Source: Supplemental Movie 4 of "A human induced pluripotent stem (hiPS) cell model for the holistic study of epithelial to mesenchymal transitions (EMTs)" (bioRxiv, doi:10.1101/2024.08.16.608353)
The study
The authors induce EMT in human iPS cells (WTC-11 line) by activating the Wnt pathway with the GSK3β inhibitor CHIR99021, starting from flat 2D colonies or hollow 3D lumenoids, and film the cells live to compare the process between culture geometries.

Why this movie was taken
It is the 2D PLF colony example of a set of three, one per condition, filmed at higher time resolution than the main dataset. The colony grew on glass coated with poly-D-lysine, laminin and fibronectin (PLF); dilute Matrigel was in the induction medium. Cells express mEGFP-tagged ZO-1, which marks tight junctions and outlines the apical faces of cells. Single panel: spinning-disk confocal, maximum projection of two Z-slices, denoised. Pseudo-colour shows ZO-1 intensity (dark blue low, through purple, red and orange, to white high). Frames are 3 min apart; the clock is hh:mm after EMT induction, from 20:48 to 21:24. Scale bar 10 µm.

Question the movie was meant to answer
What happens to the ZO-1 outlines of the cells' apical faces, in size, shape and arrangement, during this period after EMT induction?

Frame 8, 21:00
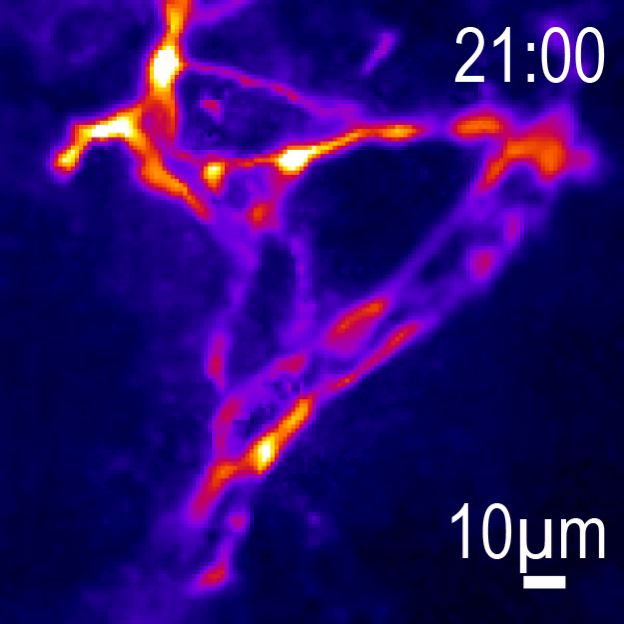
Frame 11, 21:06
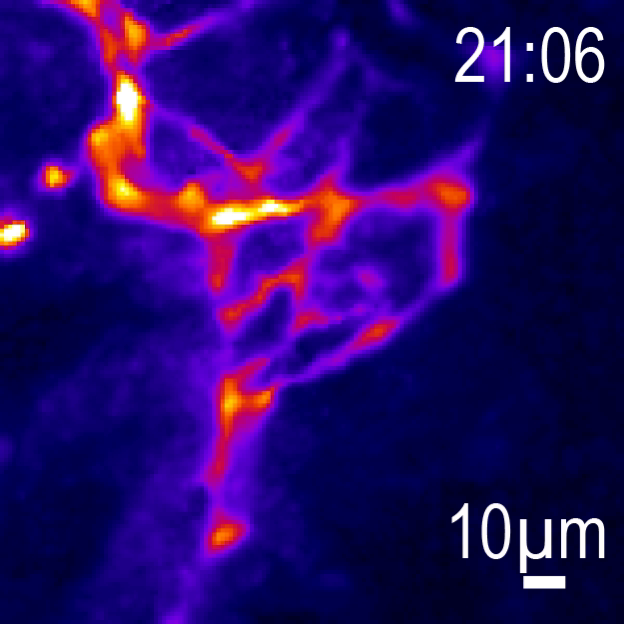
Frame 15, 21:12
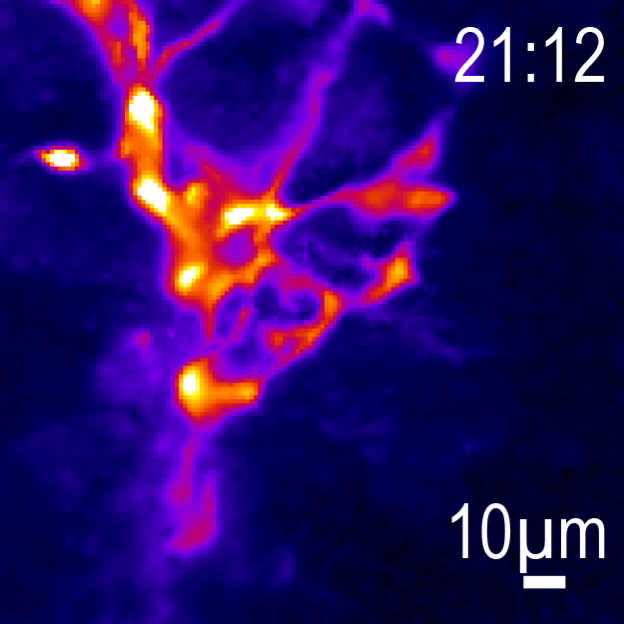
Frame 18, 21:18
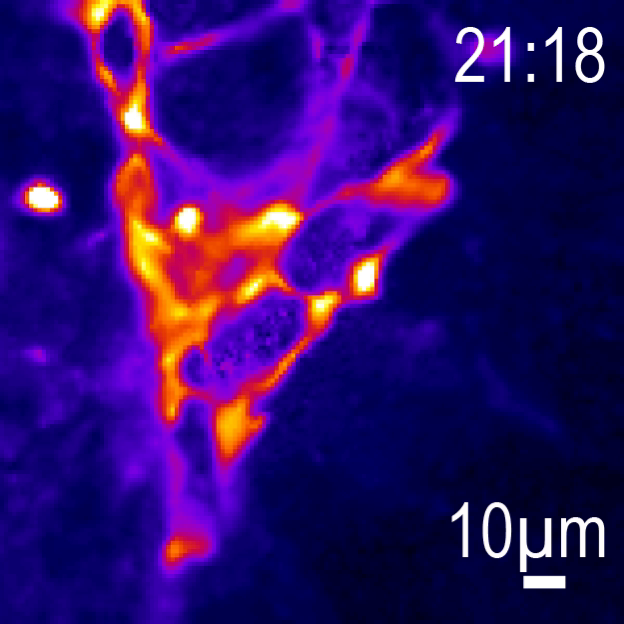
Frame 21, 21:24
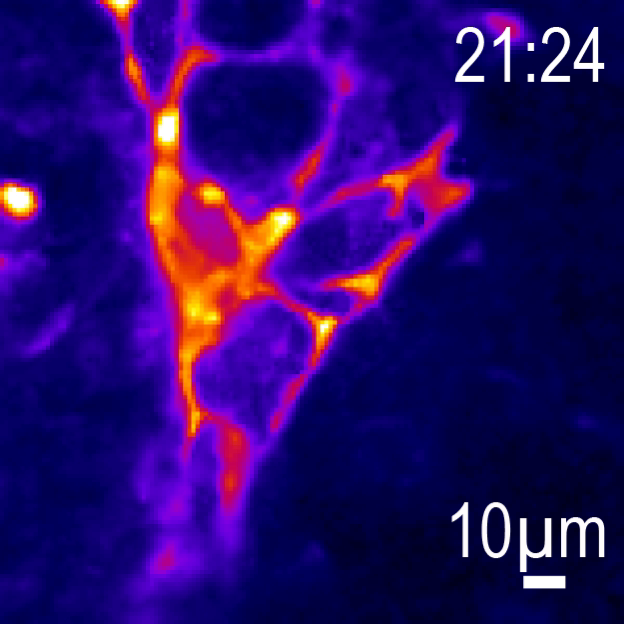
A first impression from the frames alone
A torn border rounds up into a dense ZO-1 body, then spreads out again as the border rejoins. Seen: at 21:09 the side border parts from the upper junction. Its free piece shortens (21:12) and becomes a compact, saturated body that sits nearly still from 21:15 to 21:21. A faint line reaches the far corner by 21:18. At 21:24 the body has spread into an elongated wedge pointing along that line, beside a small new compartment. Known: ZO-1 can form condensates and respond to junctional tension in other systems. Inference: the body may act as a local store that holds junction material while the border is slack or broken and gives it back when the border is re-tensioned. That would mean a junction losing its line has not lost its ZO-1, so a gap would be a reversible state and not an EMT endpoint. A border rotating edge-on into the two slices and then flattening is the main alternative.

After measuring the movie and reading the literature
Thinned cell border briefly gathers ZO-1, then re-spreads
In one border of one flat stem-cell colony undergoing EMT, part of the junction outline fades while the rest packs into a dense ZO-1 spot for about six minutes and then lengthens again beside a continuous line, but whether the border ever tore, or whether the spot stores junction protein, cannot be told from this film.

What cannot be said comes first. This film does not show that the border tore, that its ZO-1 was conserved, or that the same ZO-1 rebuilt the line. The deciding tests (raw z-stack, membrane marker, photoconversion) cannot be run on these files. The case is one border in one colony.

Late in EMT this colony edge is retracting. One side border shortens from about 77 to 29 pixels between 21:06 and 21:15 while its peak climbs to saturation. It stays compact and nearly still until 21:21 and is a wedge again at 21:24. It remains joined to the lower border throughout. Above it, the line to the far corner fades from 80 to about 37 display units. Part of it is undetectable at 21:09; it is at the detection limit at 21:12-21:15, stronger from 21:18, and clearly above control only at 21:24. The faded part stays at cell-interior level, not empty background.

The store idea predicts conserved signal. Region sums rise 2.4-fold before any clipping, which counts against it; they match between 21:12 and 21:24 (268k, 262k), which does not exclude it. A smaller disc gives 162k and 180k.

Is it optical? At 21:15 the body gains 31% while three neighbours change by +15, -6 and -10%, so that rise is mostly local. But neighbours share the rise at 21:18 and the dimming at 21:24, so focus or display drift contributes. I favour ordinary junction contraction with some tilt (52%) over a mainly optical event (28%).

Does it repeat? The full sequence: 0 of 2 other movies. The lumenoid film has a partial shape match, a bar going from 151x30 to 59x39 and back to 96x35 pixels, still saturated and without rejoining. Brief saturated bodies are common (57 of 72 tracks come and go), but only 11 of 72 do so and last three or more time points, and I could not sort them by torn or intact border.

Two notes for users. Movie 4's scale bar is probably about threefold too short. The movie clock runs 3 min behind Fig. 7D (by eye).

The paper describes apical closure only; Fig. 7D shows stages before and after the body without comment, and Fig. S6 plots ZO-1 by height. The nearest account opened, PMC8305272, reviews reversible ZO-1 dilution followed by contraction and recruitment in frog embryos. What remains new is a compact body at the end of the piece in human EMT, once. Shape change: seen. Cause: untested.

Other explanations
(1) Mainly optical (about 28%): the border tilts edge-on or moves through the two-slice maximum projection, under denoising. FOR: 2.4-fold rise before clipping; displayed field sum up 15% at 21:18 then falling; shared rise at 21:18 and shared fall at 21:24. AGAINST: the 21:15 rise is mostly local. Decisive test (raw z-stack) cannot be run.
(2) Leak-repair type response (about 10%): a stretched, ZO-1-diluted stretch triggers contraction and ZO-1 recruitment. FOR: order and minutes timescale match the account in PMC8305272. AGAINST: the dense body lies at the end of the remaining piece, not on the dim stretch; no Rho, actin or permeability readout.
(3) First reader's store (about 6%): FOR: equal region sums at the unclipped 21:12 and 21:24 (268k, 262k). AGAINST: signal is not conserved while the body forms; clipped during the body phase; the smaller disc does not match (162k, 180k); photoconversion cannot be run.
(4) A tiny apical face closing to a point (about 4%), as the authors describe for other cells. AGAINST: no enclosed outline is seen shrinking into the body.

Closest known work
Nearest: PMC8305272 (opened), a review describing Stephenson et al. 2019 'Rho flares' (original not found or read): junction elongation dilutes ZO-1 at a site, then RhoA, actin, membrane contraction and ZO-1 recruitment repair it; leak sites open no more than 5 min, Xenopus gastrula. Same: reversible local ZO-1 loss and gain in minutes. Differs, and all that is left as new: human iPS cells in EMT, and a compact body at the end of the remaining piece, in 1 border, without any Rho or leak readout.
PMC11324514 (opened): ZO-1 condensates nucleate, elongate (0.53 um/min) and fuse into a belt after calcium switch. Same: compact ZO-1 extending into a line. Differs: first assembly.
PMC10171865 (opened): ZO-1-GFP in mouse gastrulation EMT, pulsed apical constriction, fewer apical junctions before ingression. No dense-body reversal in the passages read.
PMC5241865 (opened): contractile activity at tricellular contacts displaces tight junctions, reversed by myosin inhibition; EpCAM loss in gut cells.
PMC9209458 (abstract only): junction contraction and Pak3.

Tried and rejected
Literal tear: unproven, trough stays at cell-interior level. Conservation: fails in the gathering phase, untestable while clipped. Debris: not supported, the body stays joined to the lower side border at all six time points. Repeated frames: exact duplicates only; the sequence spans seven distinct images.
Census of compact saturated bodies: appear and vanish within the film in 15 of 19, 28 of 36 and 14 of 17 tracks (Movies 4, 5, 6), but most last 1-2 time points, and it does not sort torn from intact borders, so it cannot show that such bodies are independent of tears; I withdraw that use. Varying threshold (200, 240) and link distance (25-60 px) keeps the majority transient in every movie, but those lasting 3 or more time points stay few: 1-5, 7-9 and 1-8. The far corner's saturation at 21:21 is weak as a counter-example, since it is the other end of the same dim stretch; the lower vertex is better.
Ridge endpoints and integration polygons were hand-drawn. Original Rho-flare and ZO-1 phase-separation papers were not found by search.

